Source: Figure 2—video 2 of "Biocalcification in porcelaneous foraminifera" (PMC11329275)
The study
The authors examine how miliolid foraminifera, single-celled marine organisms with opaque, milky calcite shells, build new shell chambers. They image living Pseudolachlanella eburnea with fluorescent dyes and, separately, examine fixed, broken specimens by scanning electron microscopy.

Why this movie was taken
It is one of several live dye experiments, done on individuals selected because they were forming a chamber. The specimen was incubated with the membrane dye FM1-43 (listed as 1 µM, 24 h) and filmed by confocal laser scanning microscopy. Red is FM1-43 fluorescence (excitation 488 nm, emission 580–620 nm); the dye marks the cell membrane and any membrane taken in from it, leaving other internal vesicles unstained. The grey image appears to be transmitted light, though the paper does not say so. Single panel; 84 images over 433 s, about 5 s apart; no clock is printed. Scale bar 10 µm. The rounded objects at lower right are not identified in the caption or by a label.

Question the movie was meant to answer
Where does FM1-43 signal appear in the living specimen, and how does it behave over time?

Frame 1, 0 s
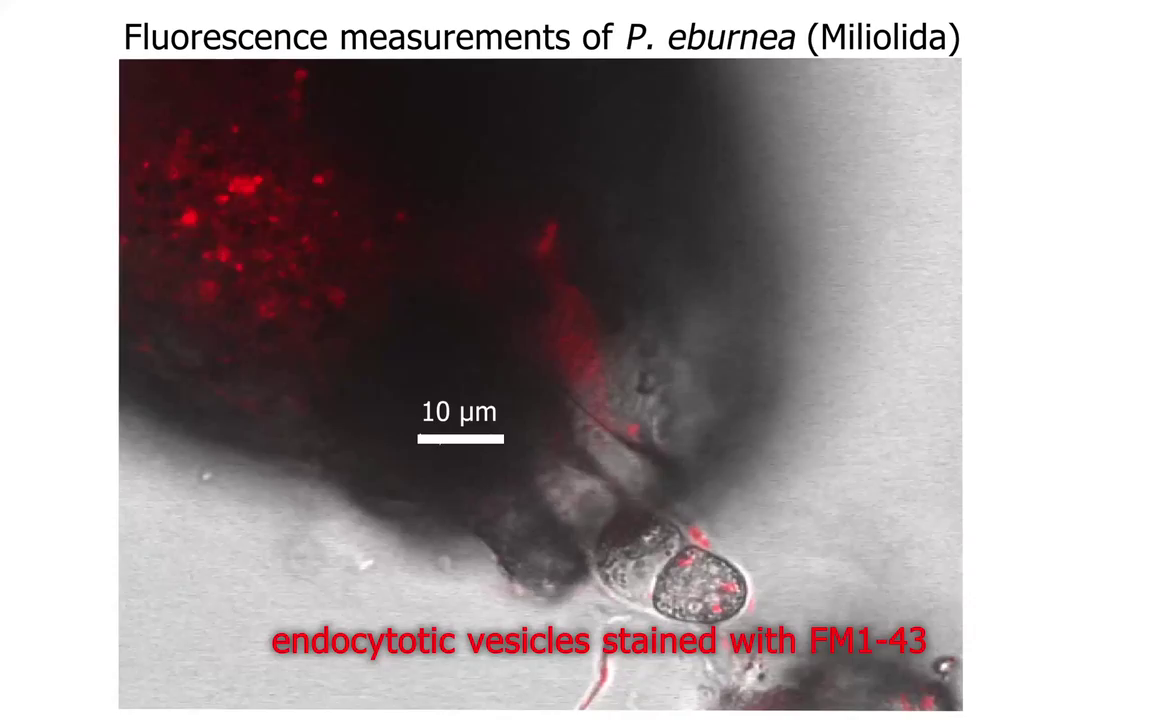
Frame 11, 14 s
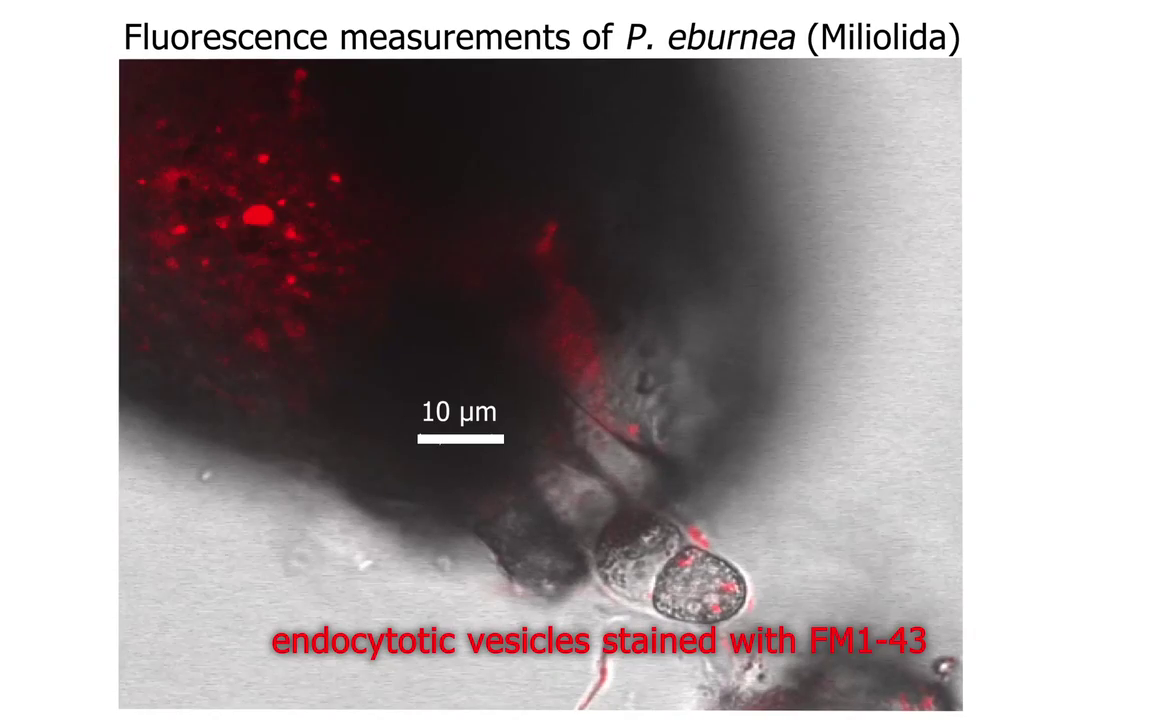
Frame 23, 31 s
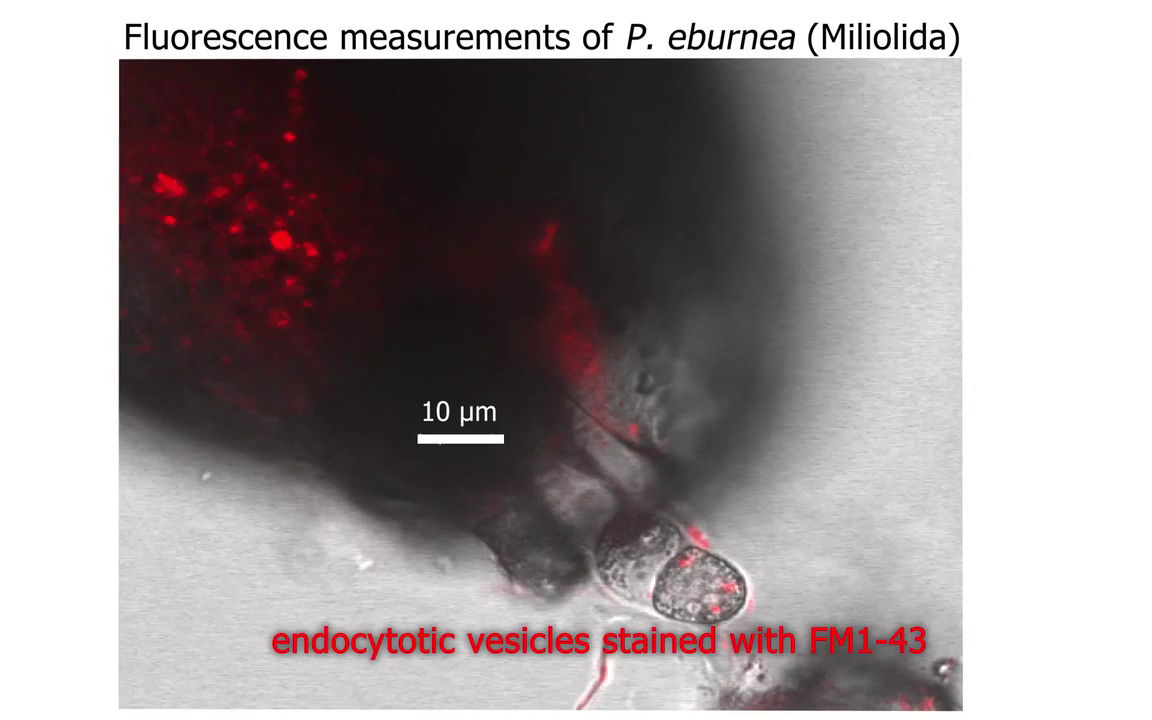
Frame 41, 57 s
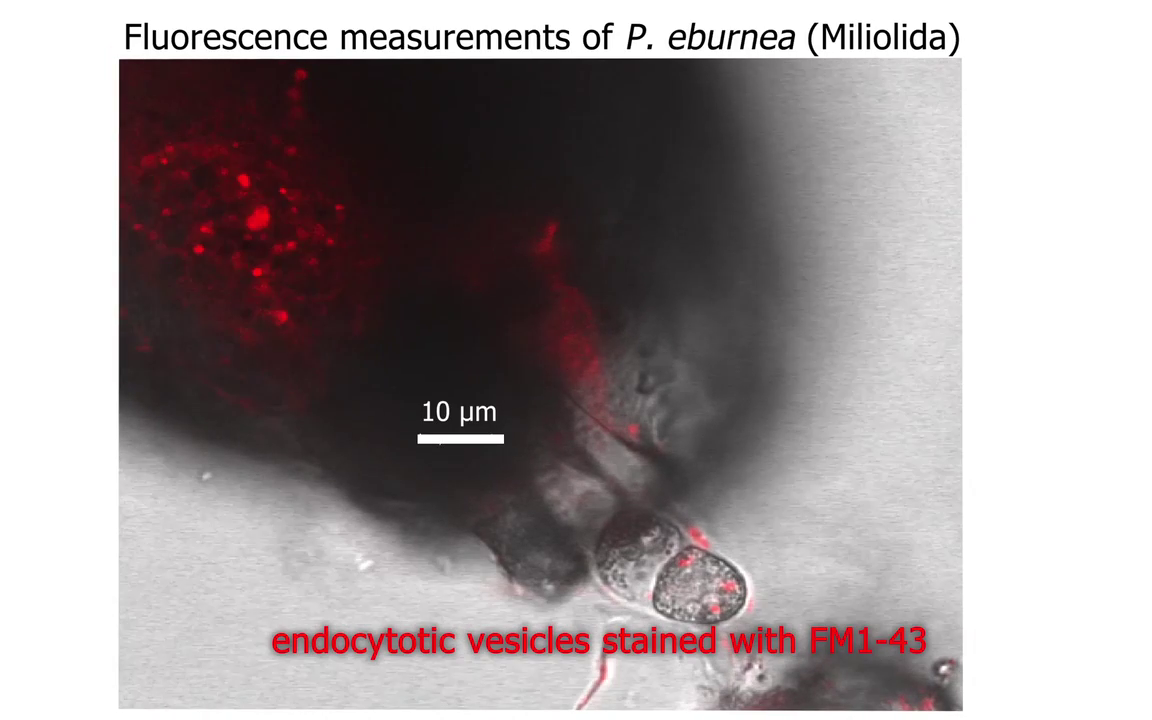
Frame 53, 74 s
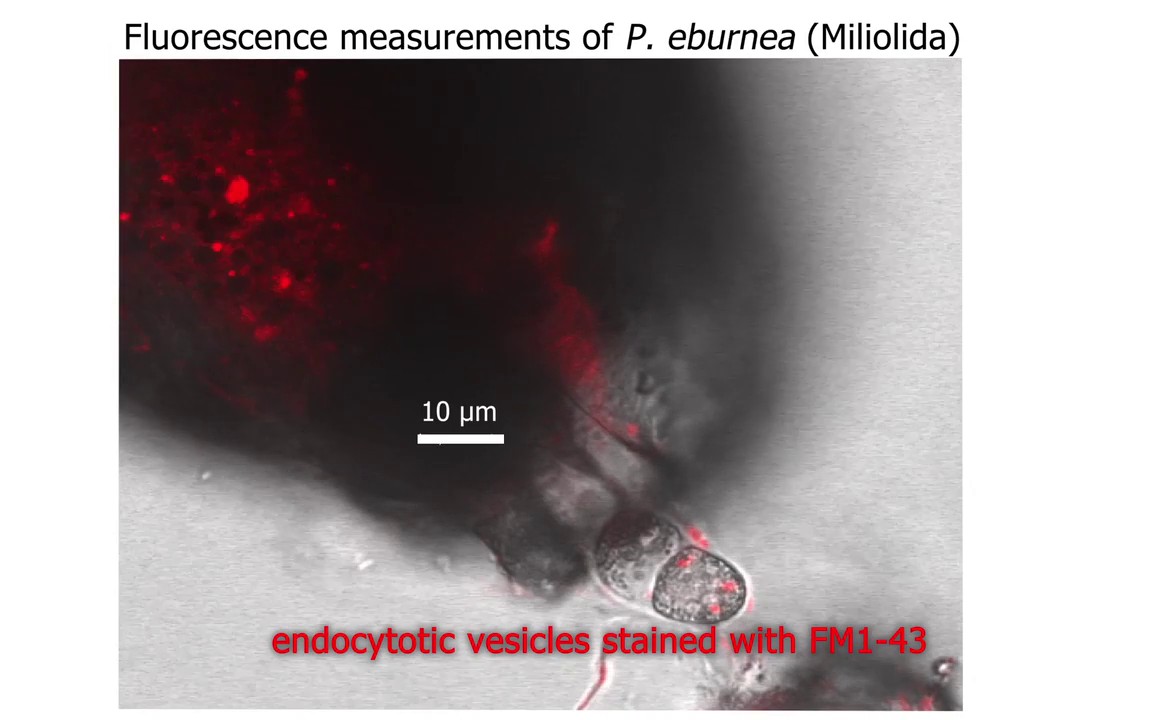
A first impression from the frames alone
The biggest FM1-43 bodies look filled, not rimmed, so they may not be simple seawater vesicles. Seen: bodies roughly 2-3.5 µm wide are bright across their whole profile at 11-37, 74-98, 345-358 and 395-433 s, while ring-like profiles are rare and faint (about 31, 245 and 308-313 s). Established: FM1-43 fluoresces in membrane, so a large fluid-filled endocytic vesicle should have a bright rim and dim centre in a confocal section if resolution allows. Inference: the filled bodies may be multivesicular or multilamellar late endosomes, digestive or residual bodies, or tight clusters, and the rare rings may be the better seawater-vesicle candidates. Detector saturation, scatter by the shell and autofluorescence could also fill the profile. The movie's label 'endocytotic vesicles' therefore may cover more than one kind of compartment.

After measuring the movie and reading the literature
Large dye-stained bodies look filled, not hollow
In one filmed shell-building single-celled organism, 6 of 7 measurable images of large bodies lit by a membrane dye were bright right through to the centre, which does not fit a simple bubble of swallowed seawater, although what fills them was not tested.

The tests that would settle this cannot be run on the film: raw unsaturated data, an unstained control, a fluid dye in the same vesicle, a short dye pulse, or electron microscopy of the same body. What follows is about shape in one specimen; content and cause are untested.

FM1-43 glows in membrane, so a 3 µm vesicle of plain seawater should appear as a ring in an optical section. The reader saw bodies bright throughout. Many of those examples are clipped at the top of the display range and prove nothing by their flat tops: 30 of 46 large body-images peak at or above 200. Among the 16 unclipped images none has a centre below 0.8 of its peak, but those under about 2.5 µm could hide a shell under severe blur. The useful evidence is seven images at least 2.6 µm wide. Six have centre/peak of 0.97-1.00; one, f138, is 0.89. Planted shells of 2.7-3.2 µm gave 0.49-0.60 with moderate blur and 0.72-0.84 with severe blur, while real puncta are 0.55-0.80 µm wide.

Some measurements point the other way. A shell model fits 5 of the 16 images better, and 3 or 4 of the seven largest, although that fit also misreads planted solids. Moving the centre to favour a dip lowers f71, f95 and f306 to 0.85-0.90, within reach of a severely blurred shell, though planted shells were not searched that way. Edges of clipped bodies are ambiguous. Ring-like profiles exist, but random cytoplasm can match them.

I think membrane-packed late endocytic or digestive bodies, or tight clusters of small vesicles, are the likeliest contents, at about 55%. Dye had 24 h to travel inward. Dye-binding or autofluorescent contents are the main rival; controls are mentioned but not shown for this band.

The paper pairs Calcein and FM1-43 from separate experiments and reads both as seawater uptake in 1-4 µm vesicles. Fig. 2B shows the same filled bodies. Nothing here contradicts endocytosis, since late compartments lie downstream of it. The caution is narrower: FM1-43 alone does not show that each large body is a seawater vesicle. That styryl dyes reach several endosome classes is already known, for example in Chara, and foraminifera have degradation vacuoles with heterogeneous contents. What is left as new is a small measurement from a single film, with no second FM1-43 movie to repeat it.

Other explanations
1. Autofluorescent or dye-binding contents (food remains, residual material, lipid), about 25%. For: no unstained image in this band was found. Against: the paper states that autofluorescence was examined and controls were run, but shows none for this band. Not tested here.
2. Blur, scatter or off-centre sections of hollow vesicles, about 12%. For: severe blur gives 0.84 for a 2.7 µm shell, close to free-centre values of 0.85-0.90 for f71, f95 and f306; polar sections were only roughly modelled. Against: puncta are 0.55-0.80 µm and 6 of 7 large unclipped images stay at 0.97-1.00 on the centroid.
3. Saturation filling real rims, about 8% as a full account. For: 30 of 46 images are at or above 200, and the clipped-edge test does not settle them. Against: filled profiles also occur unclipped.
4. Movement during scanning distorts shape (possibly flat-bottomed f11). No test was run; unlikely to fill several near-round bodies.

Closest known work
Nearest opened: PMC11329275 itself, same film; calls the bodies endocytic and links them to seawater vesicles; filled profiles not discussed. What is left as new: only the measured fill of the larger unclipped bodies in one specimen.
PMC8211606 (passages opened): Chara; styryl and fluid dyes reach several endosome classes including multivesicular bodies. Same principle, different organism.
PMC12399780 (passage opened): Bolivina spissa electron microscopy separates empty vacuoles from degradation vacuoles with heterogeneous contents. A possible structural counterpart; no FM1-43 passage found.
PMC5094710 (passages opened): reports that FM1-43 showed vacuoles in Ammonia tepida, citing de Nooijer et al. 2009, which I did not open; whether rims were seen there is unknown.
PMC4920372 (passages opened): multilamellar bodies in Dictyostelium; FM1-43 not mentioned in the matches.
PMC2799886 (seawater endocytosis in foraminifera): not available, not read.

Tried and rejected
Using the brightest bodies as proof: rejected, display-clipped. Shell-against-solid fits as the main test: rejected, shell wins in 5 of 16 and planted 3.2 µm solids are misread in 8 of 22 under one blur. Clipped-edge test as proof: rejected, severe blur also predicts 0.43 µm. Automatic ring search: too permissive. Ring-like profiles as seawater vesicles: not supported, random points can match the contrast. Counting images as independent bodies: rejected, no tracking done.

